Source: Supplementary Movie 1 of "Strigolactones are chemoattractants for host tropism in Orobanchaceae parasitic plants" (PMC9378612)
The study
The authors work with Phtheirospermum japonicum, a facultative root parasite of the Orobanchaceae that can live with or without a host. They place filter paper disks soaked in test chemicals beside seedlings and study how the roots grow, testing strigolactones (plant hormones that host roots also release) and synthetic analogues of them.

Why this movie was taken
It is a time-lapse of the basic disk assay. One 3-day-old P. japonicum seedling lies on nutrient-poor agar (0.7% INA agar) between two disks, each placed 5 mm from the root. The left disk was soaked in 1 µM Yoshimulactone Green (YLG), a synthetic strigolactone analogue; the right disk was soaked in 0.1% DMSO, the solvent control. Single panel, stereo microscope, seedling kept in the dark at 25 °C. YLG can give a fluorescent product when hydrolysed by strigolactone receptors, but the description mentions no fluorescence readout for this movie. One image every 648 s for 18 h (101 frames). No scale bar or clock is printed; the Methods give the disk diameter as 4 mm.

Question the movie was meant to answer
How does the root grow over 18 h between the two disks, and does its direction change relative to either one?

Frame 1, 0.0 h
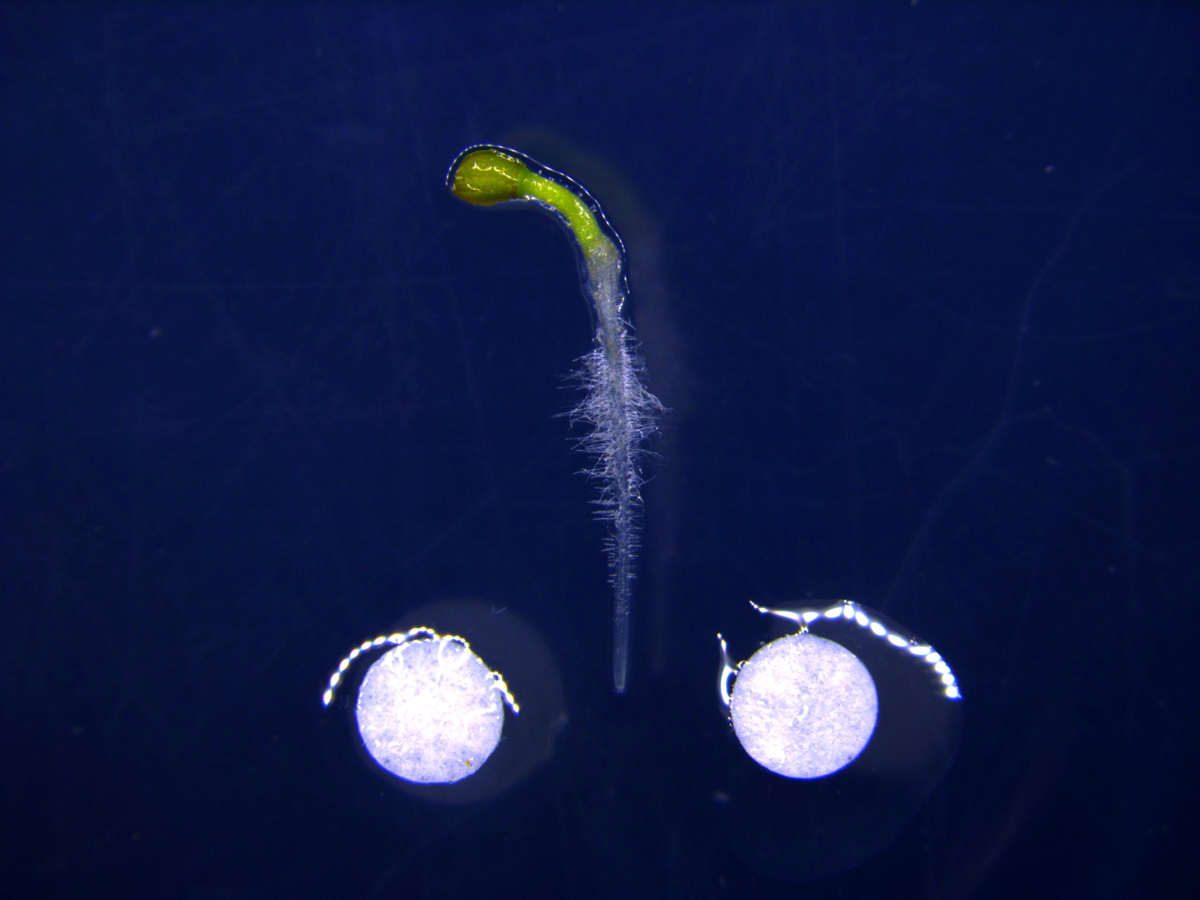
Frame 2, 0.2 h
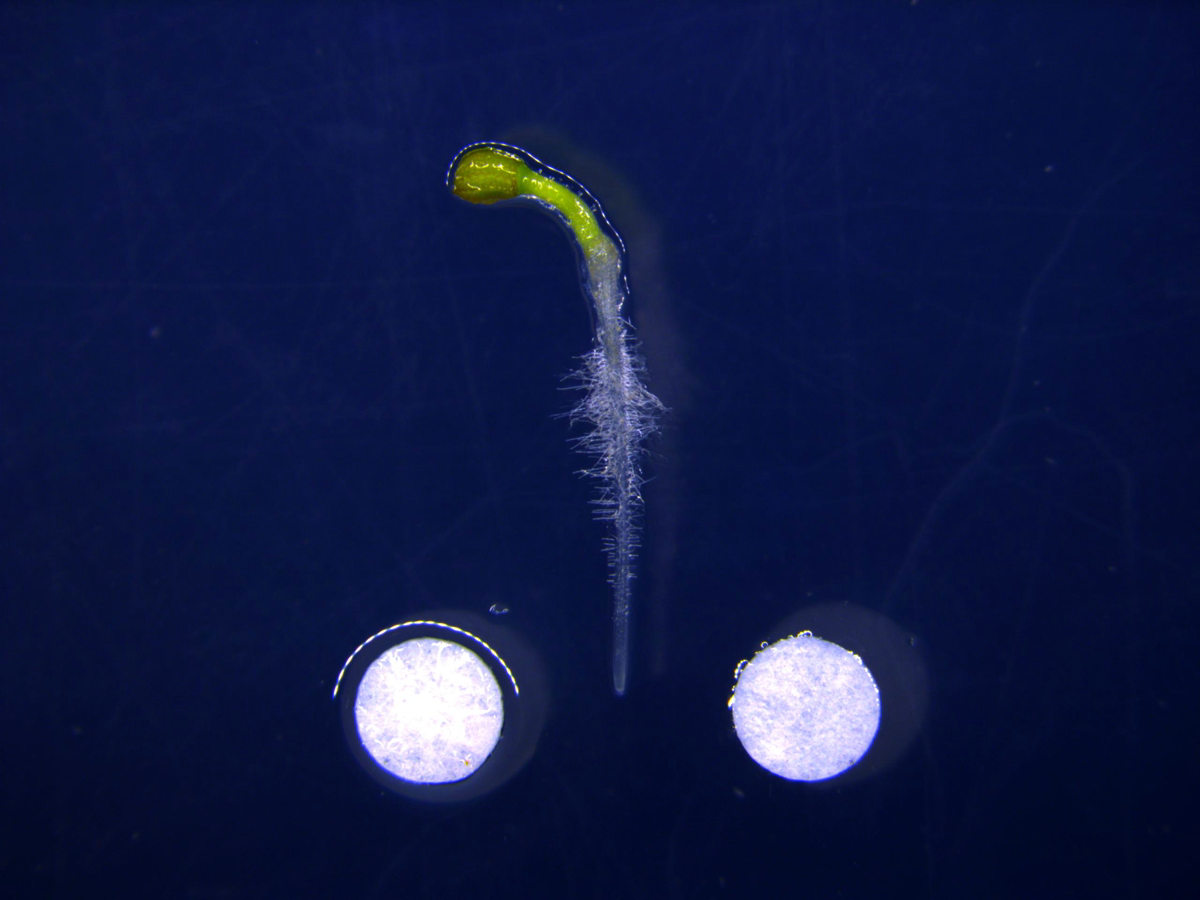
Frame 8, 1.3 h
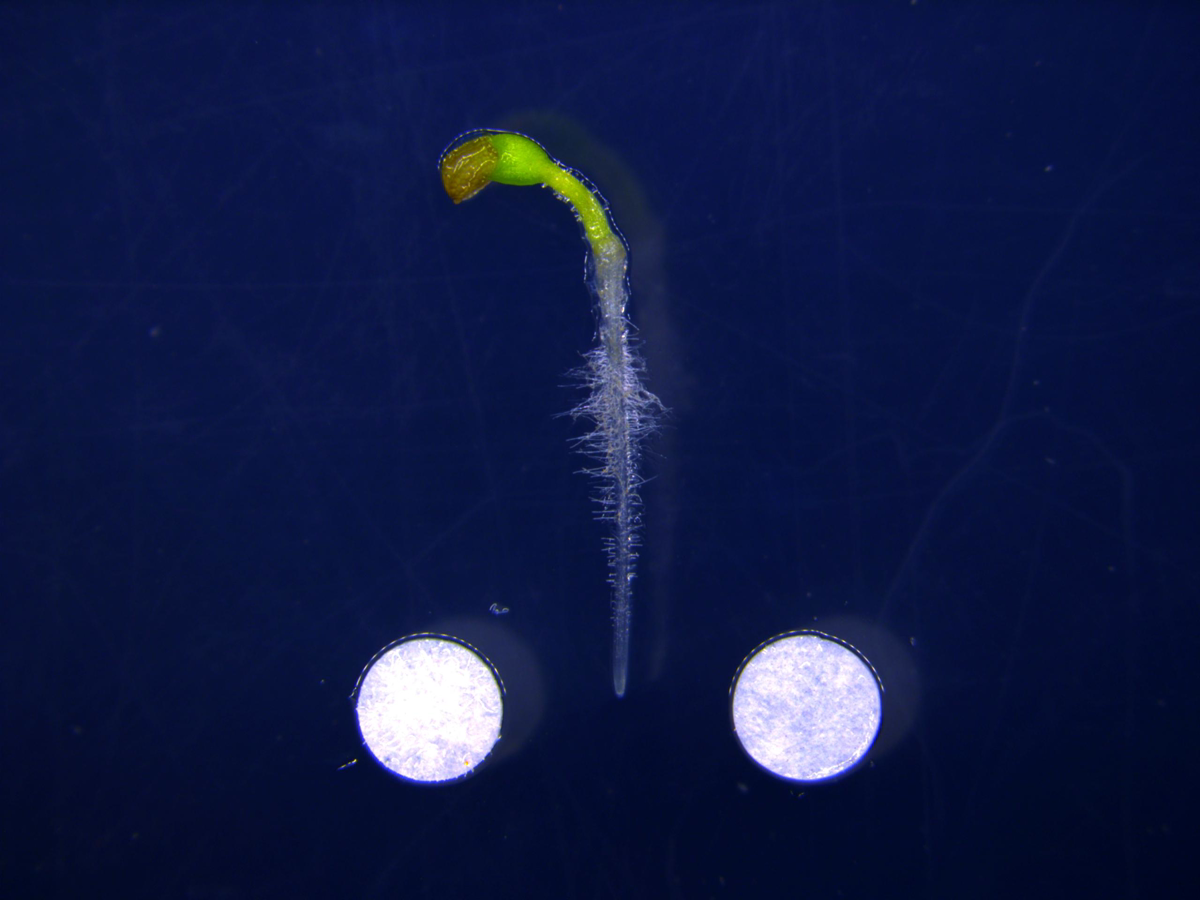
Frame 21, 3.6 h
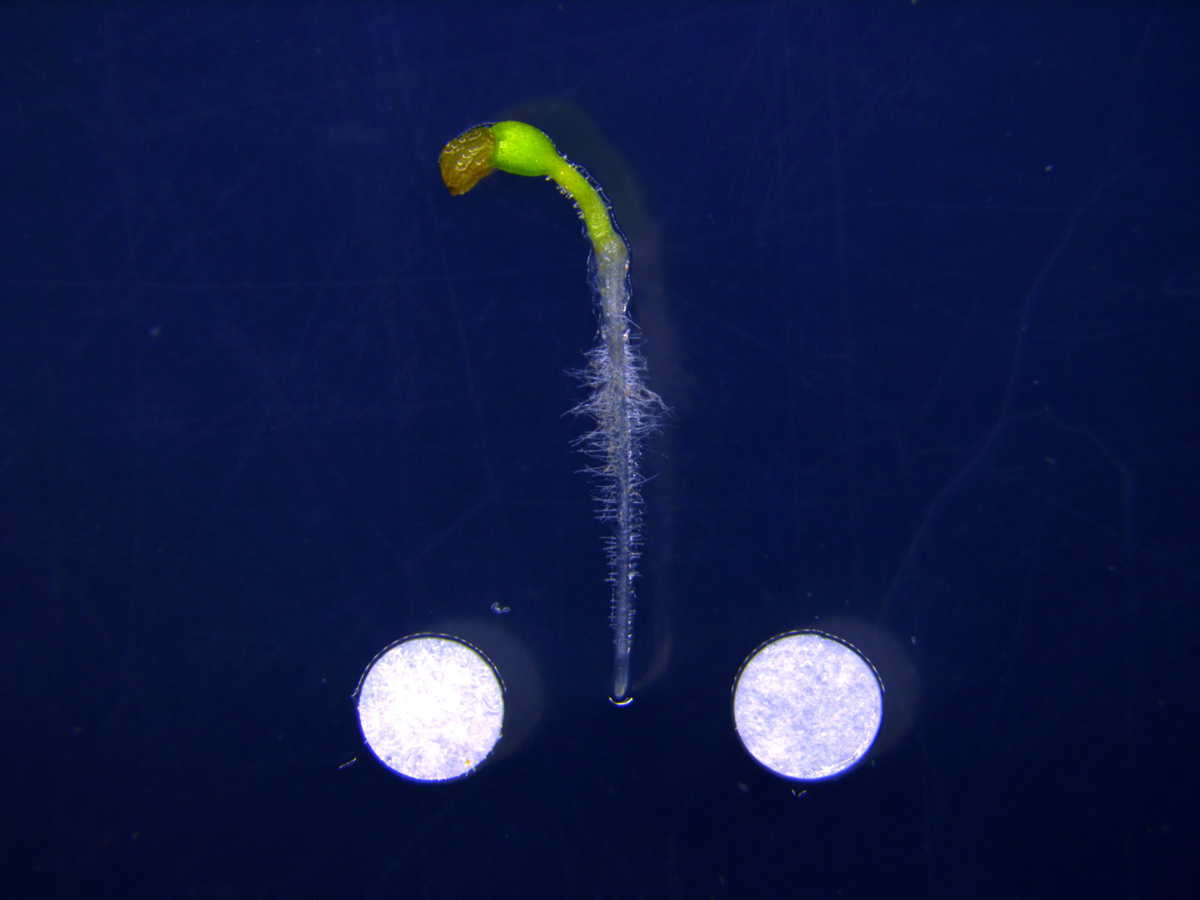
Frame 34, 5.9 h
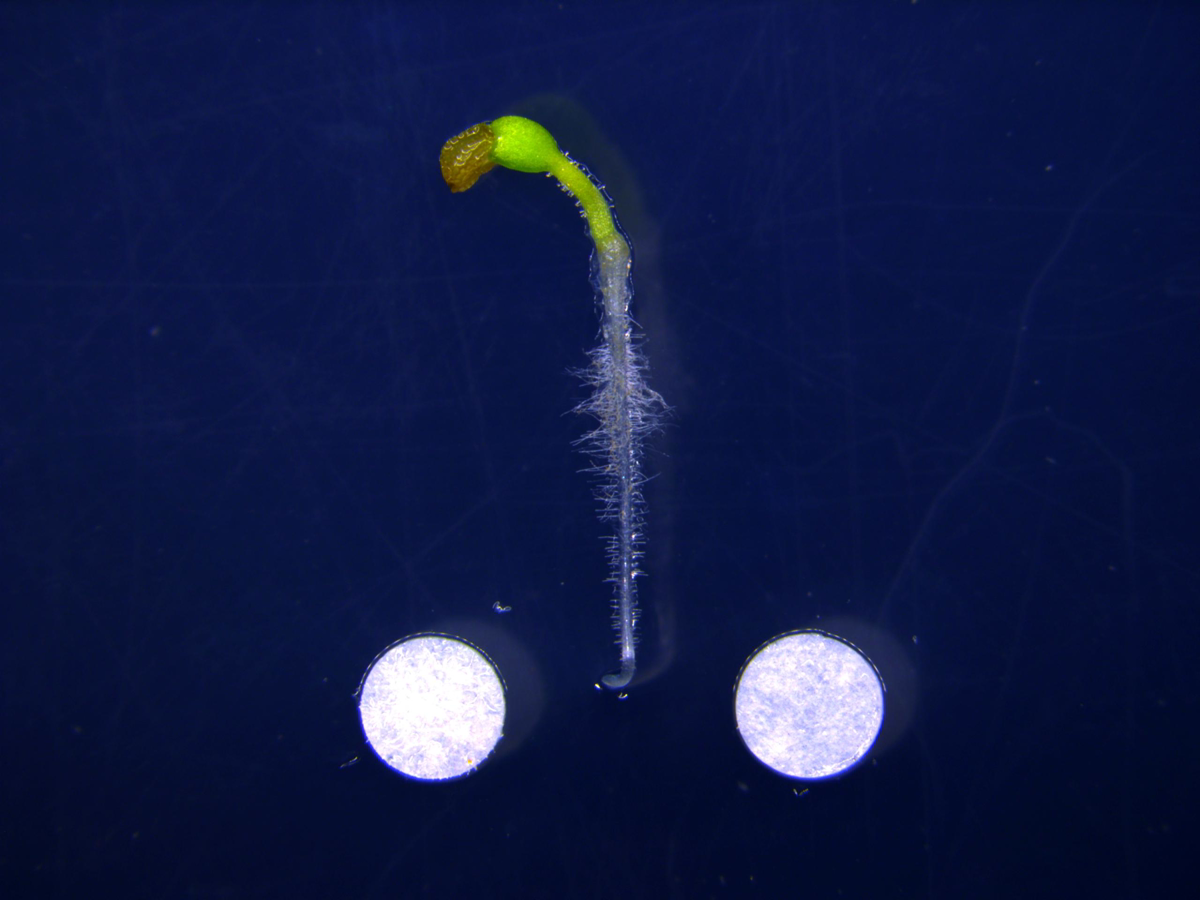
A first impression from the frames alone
The tip seems to dip into the gel just before the sideways turn. Seen: the displaced image of the root end curves inward and meets the tip by about 3.6 h, a bright crescent forms at the cap from about 2.7 h, and the sideways bend starts within about an hour. Inference: the converging image may report depth, so the tip may reach a resisting layer or the plate floor before steering. Touch could release or amplify curvature while YLG sets the side. The background treats the assay as a planar choice and does not mention this possible two-step sequence.

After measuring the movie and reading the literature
Root seems to sink before turning sideways
In the one seedling filmed, the root tip seems to sink through the gel and press on something that resists, possibly the dish floor, an hour or more before it bends toward the chemical disk; one film cannot tell whether the pressing helps cause the bend.

This rests on one root in one movie. The tests that would show cause, a side view and DMSO-only or deep-gel time-lapses, do not exist here, so what follows is an order of events, not a mechanism.

For its first hours the root seems almost idle: the tip advances 4 px by 2.3 h and then not at all until 4 h, though it later moves sideways at 8-11 px/h. The faint copy to its right suggests where the growth went. Both disks cast a copy with the same offset, so it is optical, and its distance should fall as the root nears the plane that forms it. Along the shaft it stays 36-42 px away; near the tip it closes to 12-13 px by frames 14-16. The same measure on the left side stays flat, so this is not root glare, although nearer the tip glare cannot be separated. The crescent appears at the same time, about 2.7 h. The steady leftward turn starts at 4.3-4.7 h. The reader's order is right; the delay from meeting is over an hour.

Resistance is likely but mixed. The crescent returns twice. In both later episodes it grows as the shaft is pushed away from the YLG disk, and in one the tip clearly stops. Against this, the first crescent peaks with no push, the older root does not shift back in the first descent, and crescent size is unrelated to push. Edge sharpness gives no depth trend. Floor, firmer gel or surface dimple all remain open.

Touch as a trigger is the weakest part. Neither later contact gave a turn of similar size, judged by eye. In the paper, strigolactone-treated roots show auxin and PIN2 asymmetry at 3 h, and the PIN2 root is already bent; DMSO roots and roots with a blocked receptor score zero. Chemical signalling alone is therefore fast enough and needed. Whether those roots descended is unknown. Movie 2 cannot test it.

The text passages, Figs 1-4, supplementary legends and review file passages I read do not report a descent. The closest paper opened describes Arabidopsis roots pressed into agar by gravity, pinned, and bending sideways; another describes bending about 20 min after a barrier is met. What is left as new is small: in one filmed strigolactone disk assay, a likely descent comes before the turn and is hidden by the view from above.

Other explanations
A. Descent and turn independent, the turn waiting for YLG to spread and auxin to shift: about 65%. For: the paper shows DR5 and PIN2 asymmetry at 3 h under rac-strigol, with that root already bent in the PIN2 panel, and none under DMSO (Fig. 3), so chemical signalling is early enough; lag of over 1 h after contact against about 20 min from touch to bend in Arabidopsis. Against: nothing in 1 movie; mounting of those confocal roots unknown.
B. Contact releases or amplifies a YLG-set turn: about 20%. For: order in 1 of 1. Against: by eye, 0 of 2 later contacts gave a new turn of similar size, though the tip hooked; DMSO and receptor-blocked roots (PjKAI2d2 R183H) score 0 (Figs 1g, 4d), so contact alone does not suffice, if those roots descended at all.
C. Mechanical buckling with side by chance: about 8% for the first turn. For: pushes and stall resemble stick-grow-slip. Against: 1 uM strigolactones and analogues give about 57-73% toward the disk, read by eye, and DMSO none.
D. Crescent is a dimple in gel or water surface: about 40% for the crescent alone; does not explain the closing copy.
E. Drift, focus or stage artefact: under 3%. Drift about 0.1 px/frame, removed; the jump is at frames 1-2. Disk copy offset shrinks from about 43 to 23-32 px by 18 h, perhaps gel drying, but by only 1-2 px between frames 9 and 21.
F. Tip rises: under 5%; a copy formed below would separate.

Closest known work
PMC9187721 (opened, passages), nearest: Arabidopsis on tilted or flat agar; gravity presses the tip into the gel, pins it, and the root bends sideways or slips. Same: pressing, stall, sideways bending. Differs: gel surface, no chemical source, not a parasite.
PMC6972528 (opened), commentary on Lee et al. 2020: a root bends within about 20 min of meeting a barrier, by auxin asymmetry. Differs: over 1 h here, toward a strigolactone analogue.
PMC7288464 (opened, passages): roots coil on horizontal plates under nitrate deficiency, through PIN2 and AUX1. Differs: coiling, no lateral source.
PMC9378612 (source, opened): the chemotropism itself, without depth.
PMC6563046 (not opened): KAI2/MAX2 and root skewing.
Left as new: only that such a descent precedes the turn in 1 filmed strigolactone disk assay.

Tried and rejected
Drift or frame jump: rejected. A second object beside the root: rejected, 2 of 2 disks share the offset. Focus: tip edge sharpness shows no clear trend at frames 1-31, no support for descent. Copy separation high on the shaft over the movie: too noisy. Lengthwise push in the first descent: none, about 0 px over frames 6-31. Crescent size against push speed: no relation (r -0.06). Copy at row 134: not separable from root halo after frame 20. Leftmost-tip tracking after about frame 82 merges with the YLG disk's copy and is not used; late frames judged by eye.

